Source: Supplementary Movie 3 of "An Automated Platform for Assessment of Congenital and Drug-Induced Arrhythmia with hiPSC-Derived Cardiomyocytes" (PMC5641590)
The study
The authors load cardiomyocytes made from human induced pluripotent stem cells with a fluorescent voltage dye, film them in multi-well plates on automated microscopes, and measure action potentials with and without drugs.

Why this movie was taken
It is part of a test of the method on a second microscope (ImageXpress Micro XLS, 10x) with cells differentiated in-house from the normal hiPSC line SCVI15, plated as a monolayer. These cells received 1 µM isoproterenol, a non-selective β-adrenergic agonist; an untreated well is in a separate movie. The single grey channel is VoltageFluor2.1.Cl, a dye in the plasma membrane whose fluorescence changes with membrane potential (brighter on depolarisation). Recorded at 100 Hz, said to play in real time; the file has 1000 frames but only about 500 distinct, so exact timing is uncertain. No clock or scale bar.

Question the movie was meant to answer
How do the dye signal and any cell movement behave over time in cells given isoproterenol?

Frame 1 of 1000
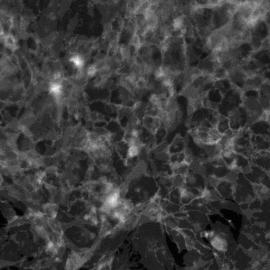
The cells are human cardiomyocytes derived from stem cells, joined into a sheet that probably beats as one tissue. In such sheets, inward pacemaker and calcium currents bring some cells to threshold, sodium and L-type calcium channels drive the upstroke, and gap junctions pass the depolarisation to neighbours. Calcium entry then triggers release from the sarcoplasmic reticulum and the myofilaments shorten. VoltageFluor2.1.Cl sits in the plasma membrane, so it outlines cell borders and leaves many cell bodies dark, and it should brighten briefly with each action potential.

Isoproterenol activates β-adrenergic receptors, raising cAMP and PKA activity. In other cardiomyocytes this speeds pacemaking, increases calcium current and hastens repolarisation and relaxation, so the experiment asks whether these cells fire and contract accordingly.

Here the sheet is nearly confluent but uneven: closely packed cells share borders, elongated processes and a few cell-free gaps interrupt them near the lower edge, and some cells may overlap. The very bright, rounded patches are probably piled-up membrane, debris or dying cells that took up extra dye; their brightness need not mean depolarisation, since resting intensity also depends on dye loading. One frame cannot show whether the cells are at rest or mid-action potential; that needs change over time.

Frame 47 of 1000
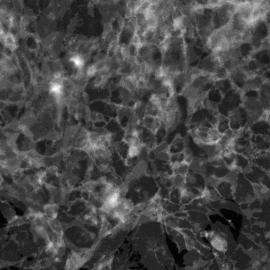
The sheet fires an action potential, repolarises, drifts slowly back toward threshold and begins a second upstroke. VoltageFluor jumps across the field between frames 15 and 17, fades to near baseline by 29, creeps up from about 37 to 45, and is caught halfway up the next rise at 47. Sodium and calcium entry probably drive the fast rise, and potassium efflux the fall. The slow creep looks like pacemaker depolarisation, which in other hiPSC-derived pacemaker cells isoproterenol steepens while shifting the funny current (PMC8245366).

Excitation is not quite simultaneous. At 47 the packed cells on the side away from the gaps have completed about two-thirds of their rise, while those nearer the gaps have completed about 40%. A wave therefore crosses the field within a frame or two, probably through gap junctions.

The beats lie about 31 frames apart, roughly 0.3 s if the stated timing holds. Isoproterenol could favour such a rate, but this well alone cannot show a drug effect. The cells also contract: borders are displaced from about 19 to 31 and back in place by 33, so excitation does produce a small shortening.

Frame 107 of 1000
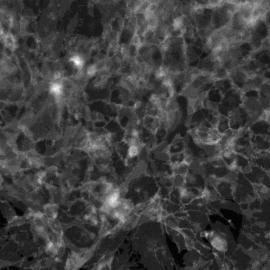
The sheet completes another action potential and then climbs slowly toward the next, stopping just short of its upstroke. VoltageFluor rises sharply between frames 77 and 79, falls almost to baseline by 89, reaches its lowest level near 93 to 97, then creeps upward to 107. This asymmetry fits a fast upstroke carried by sodium and calcium current, followed by slower repolarisation as calcium current inactivates and potassium leaves. The creep reaches roughly a tenth of the action potential's height and looks like diastolic depolarisation. Packed and flat cells show it alike, so either many cells are weak pacemakers or gap junctions share the depolarisation.

Together with the earlier beats, this keeps the rhythm near one per 30 frames, suggesting steady pacing rather than irregular firing.

The brightest clumps stay bright at rest and change proportionally less, supporting heavy dye uptake over depolarisation. The flat cells beside the gaps are dim, so they brighten little in absolute terms, but relative to their own resting signal they change nearly as much as the packed sheet. They may be thin or lightly stained, although scattered light could add to their signal. Cell borders shift slightly around 81 to 89 and are back in place soon after 93.

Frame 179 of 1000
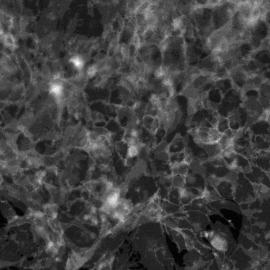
The sheet fires three more action potentials, near frames 108, 138 and 168, each with a small contraction. In the last cycle VoltageFluor is lowest near 155, creeps up through 164, jumps across the packed cells by 168 to 169, then falls through 175 to 179. These upstrokes lie about 30 frames apart, so one pacemaker rhythm probably still drives the field. The slow creep before each upstroke fits diastolic depolarisation bringing the cells back to threshold.

At 179 membrane voltage has largely recovered, yet some borders and rounded cells are displaced compared with rest at 107. A similar arrangement appears at 149, late in the preceding beat, and is gone by 157. Movement is not confined to this late phase: borders are already displaced at 175, while the membrane is still depolarised. A weak twitch therefore overlaps the action potential and outlasts it by a few frames, as expected if calcium release and cross-bridge cycling continue while voltage recovers. β-adrenergic stimulation could strengthen calcium release and speed relaxation, but this well alone cannot show that.

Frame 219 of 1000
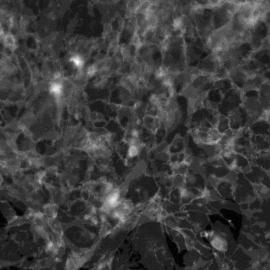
The sheet fires one more action potential and ends in early diastole, electrically and mechanically recovered. VoltageFluor creeps up to 197, rises across the packed cells by 199 to 200, remains high at 204, fades at 208 and 211, and is near baseline by 215. The rise takes three frames or fewer and the fall roughly ten, so the fast-upstroke, slower-repolarisation shape repeats. This beat starts four cycles after the one near frame 78, which keeps the average close to 30 frames and shows no missed or early beat.

At 219, about 21 frames after the upstroke, the borders and rounded cells that looked displaced at 179, only some 11 frames after its upstroke, have returned to their resting arrangement. They are still displaced at 211 and nearly back at 215, so the twitch outlasts most of the voltage signal by only a few frames and ends well before the next beat. Relaxation probably follows calcium reuptake by SERCA and export by sodium–calcium exchange; isoproterenol could hasten reuptake through phospholamban phosphorylation, but the dye reports voltage, not calcium.

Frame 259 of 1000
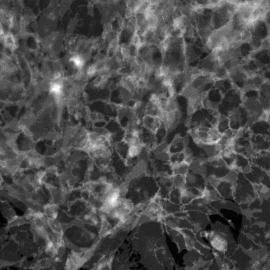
The sheet completes one action potential, depolarises slowly through diastole and launches the next, now caught near the top of its upstroke. VoltageFluor is high by frame 229 and still high at 233, falls through 237 to 241, bottoms near 247, creeps up to 257, then jumps across the packed cells by 259. The rhythm holds at 30 frames, with no early or missed beat.

Membranes spend roughly 12 to 13 frames depolarised per beat, leaving about 17 for sodium and calcium channels to recover and for pacemaker current to bring the cells back to threshold. At 10 ms per frame this means about 200 beats per minute with action potentials near 0.13 s, both fast for typical hiPSC cardiomyocytes. Isoproterenol could contribute, but the uncertain timing could too.

At 259 the packed cells on the side away from the gaps have nearly finished their rise while those at the far edge and beside the gaps have reached two-thirds to four-fifths, as in a wave crossing within a frame or two. Borders are almost as relaxed at 259 as at 219, because shortening has not yet developed so soon after the upstroke.

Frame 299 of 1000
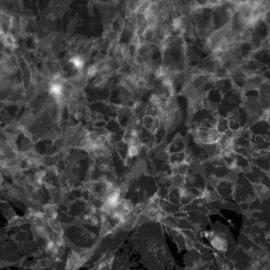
The sheet finishes repolarising, drifts back toward threshold and fires its next action potential, now in late repolarisation. VoltageFluor falls through 269 to 273, creeps up until about 286, jumps across the packed cells by 289 and fades again from 295 to 299. These last two upstrokes lie about 30 frames apart, and the seven cycles since the beat near frame 78 average the same. Such regularity suggests one dominant pacemaker rhythm, with no early afterdepolarisation or extra beat in this interval; both can arise when β-adrenergic drive overloads other cardiomyocytes with calcium.

At 299, roughly 11 frames after the upstroke, a ring-shaped cell in the packed region and a small rounded cell below it look sharper and rounder than at 259. Neighbouring borders are displaced as well, already by 295, so these cells are probably pulled or shortened as the sheet contracts, although focus contributes. Frame 179 showed displacement at the same phase, which strengthens the case for a small twitch that develops during the action potential and continues as voltage recovers. Isoproterenol's contribution to rate or force still cannot be separated from baseline here.

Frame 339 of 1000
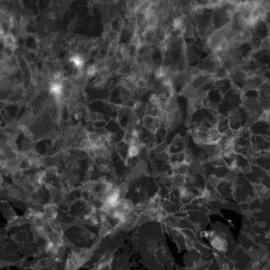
The sheet depolarises slowly, fires one action potential and recovers, ending in early diastole. VoltageFluor creeps up from 309 to 317, jumps across the packed cells by 319 to 321, is still high at 324, then falls through 328 and 331 to near baseline by 335. This upstroke comes 30 frames after the last, so the cycle is unchanged. No extra depolarisation interrupts repolarisation.

The ring-shaped cell that looked round at 299, about 11 frames after its upstroke, rounds similarly near 331, about 13 frames into this beat, and borders across the packed sheet are displaced from at least 323 to 331. By 335 most of that displacement is gone, and by 339 the cells are back in their resting arrangement. Such repetition argues for a small twitch that overlaps the action potential and ends a few frames after it, probably because calcium-activated cross-bridges briefly outlast the electrical signal. The ring-shaped cell may also be passively pulled by contracting neighbours.

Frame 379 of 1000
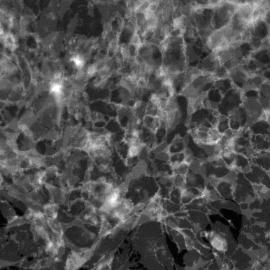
The sheet fires one full action potential, drifts back toward threshold and starts the next, so it is now just past the upstroke. VoltageFluor is already high at 349 and 353, falls through 357 to near baseline by 360 to 364, creeps up to 375, then jumps across the packed cells by 379. The upstrokes near 78 and 378 are ten cycles apart, averaging 30 frames, so fast pacing with steady recovery continues.

Comparing 339 with 379 separates the two phases of the beat. At 339, about 21 frames after its upstroke, the ring-shaped cell and the dark cell beside it are in their resting arrangement. At 379, about one frame after the upstroke, borders are only beginning to shift, so depolarisation is nearly complete before much shortening appears. That order is expected if calcium must enter, trigger release and bind the myofilaments before cells pull on each other. Relaxation therefore seems complete before most of the slow diastolic depolarisation, presumably because SERCA and sodium–calcium exchange have cleared enough calcium. The large brightness change at 379 also alters these outlines.

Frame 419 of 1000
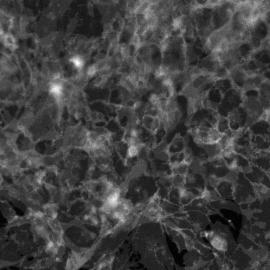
The sheet repolarises, drifts back toward threshold and fires another action potential, now in late repolarisation. VoltageFluor falls through 389 to near baseline by 393, creeps up until about 405, jumps across the packed cells by 408 to 409, then fades through 415 to 419. This upstroke comes about 30 frames after the last, and eleven cycles since the beat near 78 average the same, with no early or missed beat.

The twitch repeats in phase. At 389 and again at 419, each about 11 frames after an upstroke, the ring-shaped cell looks rounder, the dark cell near it more compact, and borders elsewhere are displaced. Part of this displacement remains at 393, when voltage is already low, supporting tension that outlasts repolarisation. It is gone by 397, about 19 frames after the upstroke, so relaxation ends early in diastole. Prompt calcium reuptake would fit β-adrenergic drive, but the dye does not report calcium, and focus contributes to these shapes.

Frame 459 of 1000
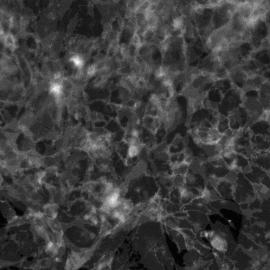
The sheet depolarises slowly, fires one more action potential and returns to diastole. VoltageFluor creeps up from 429 to 437, jumps across the packed cells by 439 to 440, remains high at 444, then falls through 448 and 451 to near baseline by 455. This cycle lasts 30 frames and twelve cycles since the beat near 78 average the same, so the pacemaker rhythm has been steady over that stretch. No afterdepolarisation is visible at 455 or 459; at most the membrane has just begun its slow climb.

The dark neighbour of the ring-shaped cell looks compact around 448 to 451, as voltage recovers, and elongated by 459, about 21 frames after the upstroke. Borders across the packed sheet are displaced at 447 and 451 and back in place by 455 to 459. This supports a twitch that has relaxed by mid-diastole, probably because calcium is cleared before the next beat. Isoproterenol could hasten that clearance, but focus affects these shapes and the dye cannot show calcium.

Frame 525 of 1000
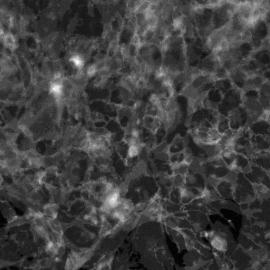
The sheet fires two action potentials, near 467 and 496, and ends late in diastole, just before the next upstroke. VoltageFluor is rising at 495, peaks across the packed cells at 499, declines steadily through 503 and 506, and is near baseline by 510 to 514. No flat plateau is resolved, so potassium current probably overtakes calcium current soon after the upstroke; fast pacing itself shortens action potentials, and β-adrenergic enhancement of potassium current could add to this. These two cycles last about 29 frames each, slightly shorter than the 30 seen before.

From about 515 to 525 VoltageFluor creeps up by roughly a tenth of an action potential, so the membrane is not quiet before firing: diastolic depolarisation is bringing it to threshold. No afterdepolarisation is visible.

At 467 the upstroke is caught partway, with packed cells away from the gaps about 80% risen and others nearer 40 to 50%, again showing a wave.

At 525 the borders are fully in their resting arrangement, as they were at 459, so the sheet is mechanically relaxed while its membrane depolarises. The ring-shaped cell can look round in this state too, so roundness alone is a weak sign of contraction.

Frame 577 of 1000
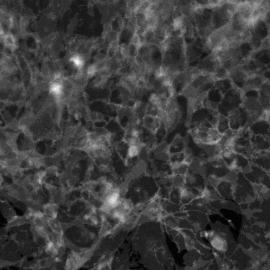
The sheet fires two action potentials, near 526 and 555, and returns to mid-diastole. In the second, VoltageFluor creeps up from 547 to 553, is partly raised at 555, high at 557 and 558, still high at 562, then fades through 566 and 569 to near baseline by 573 to 577.

Frame 555 catches the upstroke as it spreads. Packed cells away from the gaps have made about 60% of their rise, while cells beside the gaps and along one flank have made only 20 to 30%. The intermediate field average therefore reflects cells firing one after another, completed within a frame or two, and need not mean slow, calcium-dominated depolarisation in each cell. Coupled sheets conduct this way through gap junctions, and the leading cells are nearest the origin of the wave, which may lie beyond the field.

The two upstrokes are 29 to 30 frames apart. No afterdepolarisation is visible during recovery.

Borders are displaced at 569 and back in place by 573 to 577, much as at 525, so any tension has gone while the membrane begins its slow climb.

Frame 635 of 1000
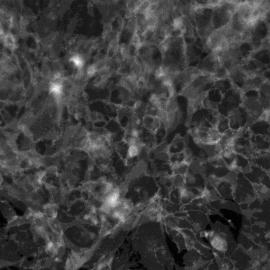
The sheet fires two action potentials, near 584 and 614, and repolarises into mid-diastole. In the second, VoltageFluor creeps up from 605 to 613, is high across the packed cells by 615 to 616 and still raised at 620, then falls through 624 and 627 to near baseline by 631 to 635. These upstrokes are 28 to 30 frames apart, and 18 cycles since the beat near 78 average just under 30, so pacemaking stays regular. No afterdepolarisation is visible.

Here the whole rise fits between two sampled frames, as expected when the wave crosses a small field quickly.

The ring-shaped cell's dark neighbour looks more compact at 624 to 627, again as voltage falls, and borders elsewhere are displaced at the same time. By 631 most of this has gone and by 635 the cells have the same resting arrangement as at 577, supporting a small twitch that ends a few frames after repolarisation. Any difference in crispness between 577 and 635, at the same beat phase, comes from image quality rather than tension.

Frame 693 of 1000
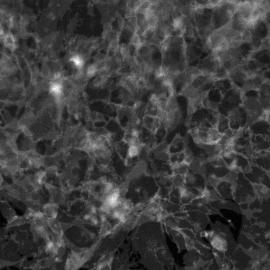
The sheet fires two action potentials, near 642 and 672, and repolarises into mid-diastole. In the second, VoltageFluor creeps up from 663 to 671, jumps across the packed cells by 673 to 674, remains high at 678, then fades through 682 and 685 to near baseline by 689 to 693. The two beats since 614 take about 58 frames, so the cycle is now closer to 29 than 30, with no afterdepolarisation in view.

Excitation crosses the field within a frame or two. At 643 packed cells on the side away from the gaps are about 95% risen, while one flank and the gap side are at 60 to 75%, so the wave enters from the same side as before. Other hiPSC cardiomyocyte sheets conduct at about 7 to 11 cm per second (PMC7844414), which would carry a wave across a millimetre in roughly a frame at the stated timing. The order shows the direction of spread but not whether the pacemaker lies inside the field.

The ring-shaped cell and its neighbours have the same resting arrangement at 693 as at 635, at the same beat phase, so the sheet relaxes to one shape between beats.

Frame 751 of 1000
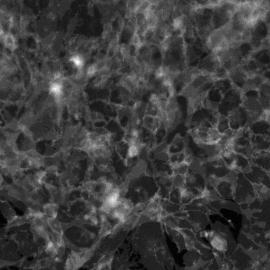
The sheet fires two action potentials, near 700 and 730, and returns to mid-diastole. In the second, VoltageFluor creeps up from 721 to 729, is high across the packed cells at 731 to 732 and still raised at 736, then falls through 740 to near baseline by 745 to 751. No afterdepolarisation follows.

The two beats are nearly the same height and shape once their different sampling of the peak is allowed for, which argues against alternans, in which strong and weak beats alternate when calcium or channel recovery lags a fast rate. Alternans has been induced in other hiPSC cardiomyocyte sheets by isoproterenol (PMC11666346), so its absence suggests that recovery keeps up here, at least electrically.

At 751 the cell borders match those at 693, the same beat phase, so the twitch returns the sheet to the same shape. The resting signal is about 1% higher than early in the recording, while action potentials are roughly a tenth smaller relative to it. This slow change could come from dye moving off the plasma membrane, light exposure, or a slight loss of resting potential.

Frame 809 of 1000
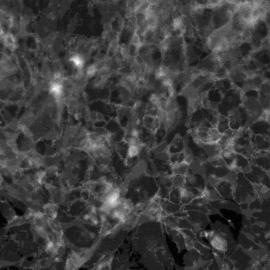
The sheet fires two action potentials, near 758 and 788, and repolarises into mid-diastole. In the second, VoltageFluor creeps up from 779 to 787, is high across the packed cells at 789 to 794, then falls through 798 and 801 to near baseline by 805 to 809. The 24 cycles since the beat near 78 average 29.6 frames, but they are not equal: cycles lasted close to 30 frames up to about 440 and now last close to 29. Pacemaking has therefore quickened slightly while staying regular. No afterdepolarisation is visible.

Duplicated frames leave the true rate open. If each distinct image represented 10 ms, the cells would beat about 400 times per minute, implausibly fast for human cardiomyocytes even with isoproterenol; 200 or fewer is more believable.

The ring-shaped cell's dark neighbour is elongated at 790, compact at 801 and elongated again by 809. Borders across the packed sheet are likewise displaced at 801, mostly back at 805 and at rest by 809, supporting a small twitch that outlasts repolarisation by a few frames and relaxes early in diastole.

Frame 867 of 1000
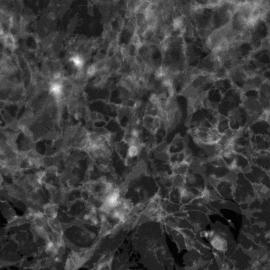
The sheet fires two action potentials, near 816 and 846, and repolarises into mid-diastole. In the second, VoltageFluor creeps up from 837 to 845, jumps across the packed cells by 847 to 848, remains high at 852, then fades through 856 and 859 to near baseline by 863 to 867. No afterdepolarisation follows.

The beats still have the early shape, but not exactly. Compared with the first ones, the cycle is one to two frames shorter, the action potential is about 12% smaller relative to the resting signal, and its recovery takes slightly longer. cAMP signalling that is still building could quicken the pacing, although it would be expected to hasten repolarisation rather than slow it. Illumination is the other candidate: organic voltage dyes can be phototoxic (PMC9332902), and warming would also speed pacing. The movie does not separate these, and it shows no arrhythmia.

The mechanical response persists. Borders are displaced at 859 and are back in place by 867, as at 809, the same beat phase. The ring-shaped cell itself changes little by eye, so the twitch is clearer in the packed sheet as a whole than in any one cell.

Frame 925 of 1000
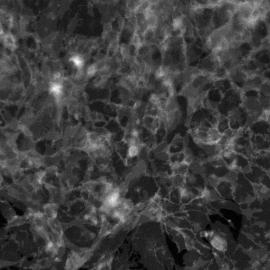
The sheet fires two action potentials, near 874 and 904, and returns to mid-diastole. In the second, VoltageFluor creeps up from 895 to 903, jumps across the packed cells by 905 to 906, remains high at 910, then falls through 914 to near baseline by 917 to 925. The two beats since 846 take about 58 frames, and 28 cycles since the beat near 78 average 29.5 frames. No afterdepolarisation is visible.

The branching processes beside the gaps brighten at 906 to 910 by about the same fraction of their resting signal as the packed cells. They may therefore belong to myocytes, or to non-myocytes passively depolarised through gap junctions, although light scattered from the packed sheet could add to their signal.

Borders in the packed sheet are displaced at 917, as voltage recovers, and have returned by 925, which matches 867 at the same beat phase. The broad flat cells beside the gaps move much less, so they probably contribute little force. The tissue resets mechanically between beats, while its membrane potential is already climbing slowly toward the next.

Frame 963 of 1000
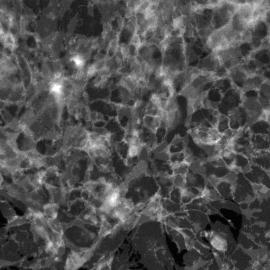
The sheet depolarises slowly, completes a full action potential and enters the next, ending just past its upstroke. VoltageFluor creeps up from 925 to 931, is high across the packed cells by 935 to 938, falling at 944, near baseline at 950 and creeping up again by 957, then high by 963. These are consecutive beats, about 29 frames apart, and they look alike, so electrical alternans remains unlikely. At 933 the upstroke is caught partway: packed cells away from the gaps are about 90% risen while the gap side and one flank are near 40 to 60%, the same order of spread as in earlier beats. No afterdepolarisation is visible.

The ring-shaped cell and the small bright rounded cell below it look rounder at 925 than at 963. Frame 925 is the resting arrangement, about 21 frames after its upstroke; at 963, a frame or so after the next upstroke, borders have begun to shift and membranes are bright. The difference therefore marks the start of a new twitch, along with the brightness change, and gives no sign of tension left over from the previous beat.

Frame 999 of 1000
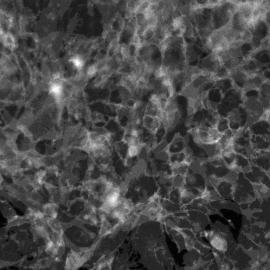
The sheet finishes one action potential, drifts back toward threshold and fires a last one, which the recording leaves partway through repolarisation. VoltageFluor is fading at 969, near baseline by 975, lowest about 981, creeping up at 987, high across the packed cells again at 993 and dimmer by 999. This upstroke comes about 28 to 29 frames after the last, and 31 cycles since the beat near 78 average 29.4, with no visible afterdepolarisation.

The ring-shaped cell is angular at 963 and 993, early in the action potential, but rounder at 975 and 999, as voltage falls. Borders across the packed sheet are displaced at all four frames and at rest only around 987, so the twitch begins within a few frames of the upstroke and changes form as it proceeds. Calcium-activated cross-bridges, with different cells shortening and relaxing at slightly different times, would explain that.

Over the whole recording the cells show fast, regular firing that sweeps across the field within a frame or two, each beat preceded by slow diastolic depolarisation and accompanied by a small contraction. Isoproterenol could sustain such pacing through cAMP and PKA, but attributing it to the drug needs comparison with untreated cells and reliable timing.

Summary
Human stem-cell-derived cardiomyocytes here form an electrically coupled sheet that fires 34 action potentials, from about frame 16 to 990. VoltageFluor rises within a few frames and recovers by 90% in 12 to 13. After each beat it bottoms out and then creeps up by about a tenth of the action potential's height before the next upstroke, as expected of diastolic (pacemaker) depolarisation. Inward currents probably drive each upstroke, potassium efflux repolarises the membrane, and gap junctions carry excitation. The spread is resolved: when an upstroke is caught midway, as at 47, 467, 555 and 933, packed cells away from the gaps lead and those beside the gaps and at one flank follow within a frame or two. No missed beats, extra beats, afterdepolarisations or alternans are visible.

The average cycle is 29.5 frames, about 200 beats per minute at 10 ms per frame, though duplicated frames leave absolute time uncertain. Cycles shorten from about 30 frames (31 for the first two) to 29.

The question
VoltageFluor rises and falls in regular beats: frames 1, 459 and 751 show diastole, 259 an upstroke, and 999 repolarisation. The resting signal rises by about 1%, while the action potential shrinks from about 32% to 28% of it.

Movement is small and repeats every beat. Borders start to shift within about two frames of the upstroke, stay displaced through the action potential, and return to rest by about 18 frames, a few frames after voltage recovers. At some sites the displacement reverses direction within a beat, so different cells probably shorten and relax at different times. The broad flat cells beside the gaps move least.

The untreated well, filmed in the same format, also beats regularly, but every 50 frames on average. The treated cells therefore beat about 1.7 times faster whatever the true frame time, provided both files share it. Most of the shortening is in diastole: from lowest voltage to upstroke takes about 12 frames with isoproterenol and 30 without, and the slow climb is steeper. Action potentials are about 15% shorter (12.6 against 14.9 frames). This is the direction expected of isoproterenol, which doubled the rate and the diastolic slope in other hiPSC-derived pacemaker cells (PMC8245366). The average movement is no larger than in the untreated well. With one field from each of two wells, this is consistent with a drug effect and does not prove it.

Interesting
First, the sheet speeds up by 3–4% during filming. The untreated well speeds up too, by about 5%, and both show shrinking signals and slightly longer action potentials. A shared cause such as light exposure or warming is therefore more likely than building β-adrenergic drive. I am confident of the trend, not its cause; varying light dose and controlling temperature would test it.

Second, contraction begins soon after the upstroke and outlasts the voltage signal by only a few frames. The late, roughly ten-frame lag seen at one place in the kymograph is local and not general. I am confident of the order but not of milliseconds or which cells generate force. Simultaneous voltage, calcium and motion imaging, with and without blebbistatin, would test this.

Third, the broad, flat cells beside the gaps look quiet mainly because they hold less dye: relative to their resting signal they change by about 26%, against 31% in the packed sheet. Yet they hardly move. They may be non-myocytes passively depolarised through gap junctions, or poorly contracting myocytes, and scattered light could supply some of their signal. My confidence is low. Troponin, vimentin and connexin-43 staining, with dye-transfer or patch-clamp recordings, could distinguish these.

